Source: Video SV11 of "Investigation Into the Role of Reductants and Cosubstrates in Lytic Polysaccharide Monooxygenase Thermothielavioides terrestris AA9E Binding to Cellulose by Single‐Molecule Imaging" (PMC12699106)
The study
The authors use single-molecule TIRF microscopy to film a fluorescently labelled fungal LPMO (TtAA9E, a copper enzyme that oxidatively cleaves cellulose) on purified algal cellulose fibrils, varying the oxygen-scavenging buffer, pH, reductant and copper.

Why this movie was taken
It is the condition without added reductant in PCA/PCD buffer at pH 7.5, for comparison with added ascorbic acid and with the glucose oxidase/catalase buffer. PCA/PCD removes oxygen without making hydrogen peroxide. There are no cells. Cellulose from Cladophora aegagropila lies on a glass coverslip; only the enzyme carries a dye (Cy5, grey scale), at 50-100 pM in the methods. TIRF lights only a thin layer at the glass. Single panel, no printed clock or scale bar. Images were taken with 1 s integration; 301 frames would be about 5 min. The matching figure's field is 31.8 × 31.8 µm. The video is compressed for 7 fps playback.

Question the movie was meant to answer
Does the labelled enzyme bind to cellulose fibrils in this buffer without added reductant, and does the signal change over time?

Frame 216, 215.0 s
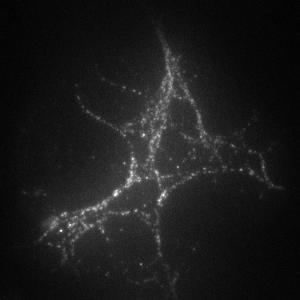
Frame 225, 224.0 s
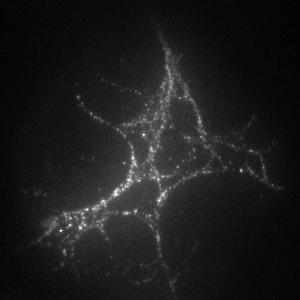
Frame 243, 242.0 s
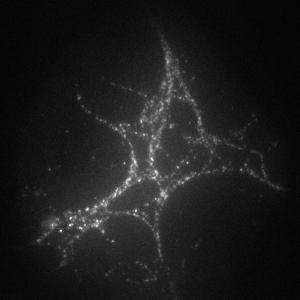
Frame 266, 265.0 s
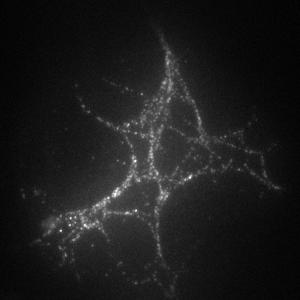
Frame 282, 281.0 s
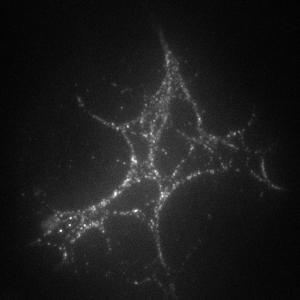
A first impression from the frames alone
A small class of bright, immobile, very long-lived spots builds up late in one bundle. The contact sheets show sharp puncta in the lower-left bundle that keep the same positions once they appear. One landed at 203 s and a second, just above it, is seen from about 222 s; both are still lit at 300 s, with one or two others nearby at 265-300 s. Such spots are less obvious in the first half of the record, while most spots elsewhere turn over within seconds. In other LPMOs, copper reduction strengthens cellulose binding, so a slowly growing tight-binding class could be enzyme reduced by PCA, a catechol. Enzyme trapped between fibrils, or aggregates adsorbing with time, would look the same. If the build-up is real, the ensemble is drifting even though total signal is level.

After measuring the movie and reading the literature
Three long-lasting enzyme spots, no build-up detected
Three bright, fixed enzyme spots do land late in one cellulose bundle and stay until the film ends, but across the whole film long stays are about as common early as late, so no build-up is detected, although a modest rise inside that one bundle cannot be excluded.

First, what is missing. No film here isolates PCA, copper or redox state on the same fibrils; the fully copper-free films were not opened; and bleaching steps cannot be counted because the spots outlast the film. The proposed cause is untested.

What is seen: three diffraction-limited spots (3 of 3 checked) switch on in the lower-left bundle at frames 204, 199-200 and 219. Two stay lit; the third, after a short gap, is lit from 229 to the end. They have the width of an isolated spot on glass. The brightest nears display saturation and makes the largest of 1,788 steps, so it may hold more than one dye.

A growing class is not detected. Places that stay lit for 40 s number 33 at the start and 31 at the end. Corrected for the end of the film, 3.5% of 995 early and 4.1% of 1,033 late arrivals stay past 60 s (difference -1.3 to +2.4 points); past 90 s it is 1.5% and 1.4%. A steady spot of the same kind sits at (179,142) from frame 71 to 175 and leaves. The counter is not blind: six synthetic late spots lifted its last value from 5 to 11, and in SV13, where the authors report slow loading, it climbs from 3 to 38.

The evidence is not all one way. Inside the bundle late arrivals stay longer in every comparison (60 s: 3.2% to 5.1%), on only 2-7 tracks a side, with intervals spanning zero. In the patch drawn after seeing the spots, p ranges from 0.06 to 0.41; clustering of the long events has p 0.11-0.12. All five films tracked show a slight late excess, including two without PCA. So a local rise is possible, but nothing ties it to PCA.

Ascorbic acid in the same buffer (SV12) makes binding rare, as the authors report. I do not count that against the redox idea, because the few binders left stay at least as long (5.6% of 107). In bulk, reduction tightens binding of another LPMO, and PCA can reduce this one in air.

A long-lived minority is already described: in the source (about 60 s, and 1-2% longer, in every condition), for Cel7A on the same cellulose and for LPMO by AFM. What is left as new is a null: in this film the ensemble does not measurably drift. Long-stay sites recurring between films of this field are a weak hint confounded by crowding. Real spots, ordinary cause, low interest.

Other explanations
1) Slow accumulation of PCA-reduced tight binders. The decisive tests (no PCA, fully copper-free, known redox state, same fibrils and concentration) cannot be run here. Against: no field-wide change; the small late excess also occurs without PCA in SV9 and SV10, and counts rise in SV4 without PCA. For: PCA reduces this enzyme in air; reduced NcLPMO9C binds more tightly; a bundle-only rise is not excluded. SV12 (ascorbic acid added) does not refute it: binding is much rarer, but of what does bind 5.6% (107 events) stays past 60 s, against 3.8% in SV11, some possibly on glass or old spots. About 4%.
2) Aggregate or multiply labelled particle. For: A makes the largest of 1,788 steps (74; median 20) and dips to half. Against: steps are continuous (70, 69, 66), illumination is uneven, labelling averaged 0.85 dye per protein. Bleaching steps not countable. About 25% for A; compatible with the main reading.
3) Trapping at crossings or defects. For: places relit, e.g. (172,157), (180,139); long-stay sites coincide with SV13 (5 against 1.1 expected, p<0.002), SV10 (8 against 2.6, p 0.002), SV12 (4 against 1.6, p 0.04). Against: not significant with SV9 (mapped within; pairs involving the sparser movies p 0.18-0.24); crowding at crossings can do this; A's site has no long stay in the 4 other movies of this field. About 15% as cause of the cluster.
Correction on pair labels in a check: main with folder other9 (SV12) is 2 against 0.8, p 0.18; main with other10 (SV9) is 4 against 1.6, p 0.04.
4) Camera or compression artefact: about 1%.

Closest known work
Nearest: PMC12699106 (source; opened): same enzyme and setup, extended 1-2% class; it does not test change over time. PMC6969433 (opened): same method and cellulose, Cel7A; 15-20% effectively immobilized. PMC5638905 (opened): AFM, NcLPMO9F immobile, ~1 min residence, some minutes. PMC5798298 (opened): reduced NcLPMO9C Kd 4.4 against 9.5 µM on PASC, and more binding anaerobically; bulk, ascorbic acid. Left as new: only the early/late comparison for this one film, which is a null result.

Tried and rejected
Tracking at four thresholds: 200-301-frame tracks in crowded fibrils are mostly overlapping molecules, so steady bright runs were used for the class. Equal follow-up windows: tracks of at least 90 s number 35, 33, 39 (threshold 6) and 11, 6, 10 (threshold 20). Total brightness falls 31.8 to 27.2 in the first minute, then is level. Upward steps over 30 fall in number, 41, 28, 22, 22, 12 (last bin shortened by the step window). I first used SV12 as evidence against the redox reading; its few binders do not leave faster, so that was withdrawn. SV13's late survival rise (0.006 to 0.017) tracks its crowding and is not read as tighter binding. SV1-3 and SV5-8 not opened (limit of five), so the fully copper-free control is missing.

